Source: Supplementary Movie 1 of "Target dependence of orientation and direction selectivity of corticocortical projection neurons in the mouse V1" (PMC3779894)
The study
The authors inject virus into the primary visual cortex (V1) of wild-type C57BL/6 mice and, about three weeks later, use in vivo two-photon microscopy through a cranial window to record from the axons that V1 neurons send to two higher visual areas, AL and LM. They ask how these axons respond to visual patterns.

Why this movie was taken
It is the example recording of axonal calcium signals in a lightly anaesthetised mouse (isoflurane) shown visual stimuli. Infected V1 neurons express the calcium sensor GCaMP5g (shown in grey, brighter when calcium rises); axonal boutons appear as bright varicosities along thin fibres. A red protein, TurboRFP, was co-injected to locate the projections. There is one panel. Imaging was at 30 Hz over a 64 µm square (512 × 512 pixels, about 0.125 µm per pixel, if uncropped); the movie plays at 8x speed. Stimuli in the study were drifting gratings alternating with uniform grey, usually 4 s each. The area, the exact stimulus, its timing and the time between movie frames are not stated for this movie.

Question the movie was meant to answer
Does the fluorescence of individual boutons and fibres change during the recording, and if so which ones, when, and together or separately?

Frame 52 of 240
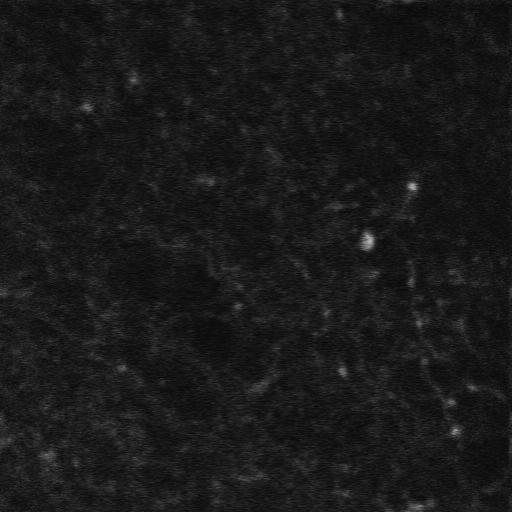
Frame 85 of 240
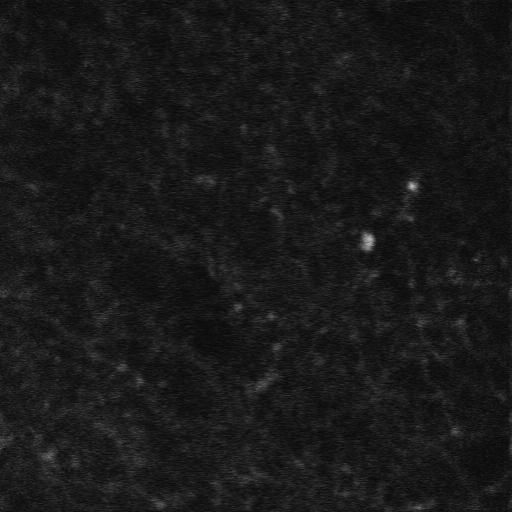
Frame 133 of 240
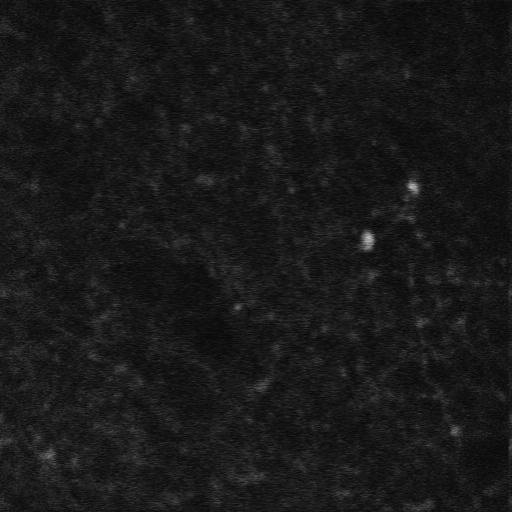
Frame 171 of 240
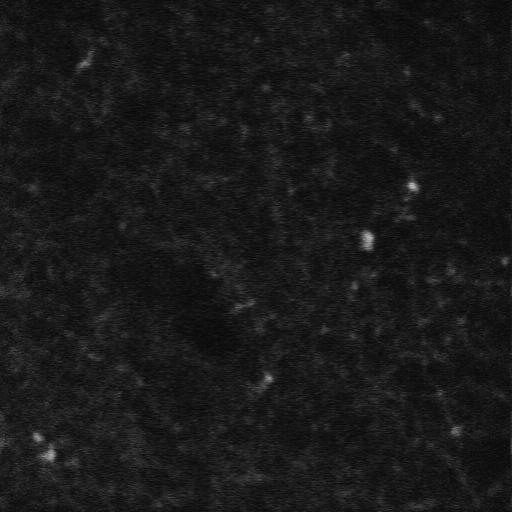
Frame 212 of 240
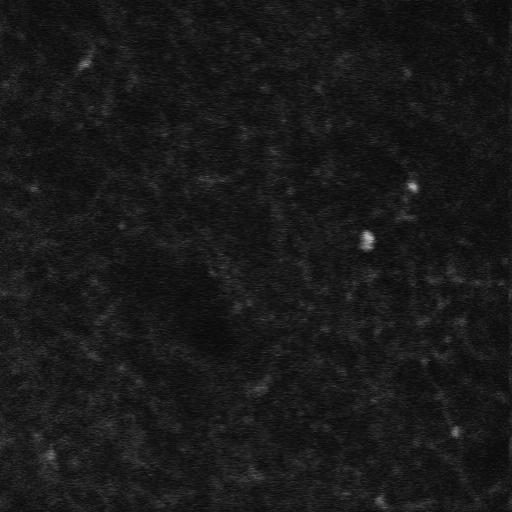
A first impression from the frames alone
Neighbouring boutons on what looks like one shaft favour consecutive steps. Seen: in the stills one bouton is relatively clear at 35, 82, 130 and 226 (cycle positions about 34-35), and the other at 41, 89, 185 and 233 (all position 41). The shaft is visible with the second at 185 and with the first at 226. Several of these rises are faint. Earlier notes called them separate axons because they fire separately, but their repeated, different positions in the cycle were not described. Inference: most likely two axons running along the same path with adjacent preferences. If it is truly one axon, spikes would be producing bouton-specific calcium, for example through local presynaptic modulation, which would be more unusual.

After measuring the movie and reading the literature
Two neighbouring boutons probably on different axons
Two nerve terminals under 3 µm apart that look like beads on one fibre light up at successive stimulus steps, most likely because they belong to two different fibres that meet or cross in the picture.

The decisive test, tracing the fibres in depth, cannot be done from this single plane. What follows concerns one pair of boutons in one movie.

The observation holds. Two bright beads, A and B, lie 2.8 µm apart beside the dark patch, in a stable recording without repeated frames. The movie cycles every 48 frames in 8-frame sub-steps, which fits six conditions of 4 s grey plus 4 s grating (an inference from the Methods). A rises at its position in 5 of 5 cycles, B at the next in 4 of 5. By step, A prefers step 4 (0.76 dF/F) and B step 5 (0.93), with step 6 (0.69) not separable from it. Both repeat beyond chance. B is irregular, many events of both fall outside these steps, and in cycle 4 A responded more at B's step.

One axon or two? A fired without B in 7 of 9 events and B without A in 11 of 13. The shaft joining them exceeded 3 SD in 3 of 7 A-alone events and both joint events, but in none of 11 B-alone events. Across all frames it follows A (t 10.9) and not B (t 1.0), as do the shaft and varicosity to A's left. So the visible fibre is A's. A faint process above B follows B (t 7.9), while strips beside it do not. Its profile crosses the pixel-block edge smoothly, which argues against compression. It is clear in only 3 of 11 B-alone events, so it rests on averaging. Beads on single axons elsewhere in the movie correlate at 0.93-0.97; A and B at 0.17.

Against this, the resting image joins A and B by a line, and two events are joint. At 185 A's own shaft rises too, so A was active then. Two axons sharing a stimulus would sometimes coincide.

I put two axons at about 93%, the reader's own favoured reading. Bouton-specific calcium on one axon is reported in awake corticostriatal axons, but here the evidence runs against it. What the steps were, and why the tuning differs, is untested.

The source paper already states the principle: nearby boutons typically differ, boutons on one fibre match, and SF and TF preferences are intermingled (Figs 2, 4, 5). Figs 1, 3 and 6 do not show the pair. This is an unplotted example of a stated result, so interest is low.

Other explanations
One axon with bouton-specific calcium, about 5%. For: joined line at rest; 2 joint events; precedent in corticostriatal axons of awake mice (PMC12488484). Against: shaft 0 of 11 B-alone events above 3 SD; B's own process in the average; 0.93-0.97 within other axons. A form in which B is a silent-shaft bouton of A's axon is not strictly excluded.

Chance firing rather than step preference: under 1% for A; about 2% for B. For: B fails in cycle 3 and fires irregularly. Against: p 0.0004.

Drift, focus or splice: under 1% (the boutons rise independently).

Bleed-through as main cause: rejected; B is near baseline (z -1.9 to 0.6) in all 7 A-alone events, and A (z -1.1 to 1.1) in all 11 B-alone events.

Streak artefact for B's upward process: not excluded but unlikely; smooth across the block edge, and absent above bright isolated spots such as (171,401), (141,442), (119,442), where correlations are -0.05 to 0.06. Several other spots do have vertical correlations because their fibres run that way, so this control is partial.

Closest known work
PMC3779894 (source; opened; figures): nearest known. Same principle; only this unplotted pair is added, so nothing of substance is left as new.
PMC12488484 (passages opened): bouton-specific events on single corticostriatal axons in awake, learning mice. The precedent for the unusual reading; different pathway, state and sensor, and not supported here.
PMC8918919 (opened; searched terms gave no match): related method only.
PMC5792425 (search opening only): bouton size changes in visual cortex; not the same finding.
Petreanu et al. 2012, cited by the source, was not found in one search and not read.

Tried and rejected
Base rate: of 15 detected peak pairs 2-3.5 µm apart, median correlation 0.94 and 40% below 0.25. Neighbours usually match because beads on active axons dominate, but unmatched neighbours are not rare.
Lateral offset of A's ridge from B: ridge fades at x 136-142, y 374, above B's centre at y 380; too faint to tell a bypass from a shaft leaving the plane.
My first report said A's further varicosity lights with A and that B's process brightens in most of B's larger events. Per event these hold in 2 of 7 A-alone and 4 of 13 B events above 3 SD, so both are now stated as averages.
The streak control on two other boutons was widened to all detected spots; it is partial because some fibres run vertically.

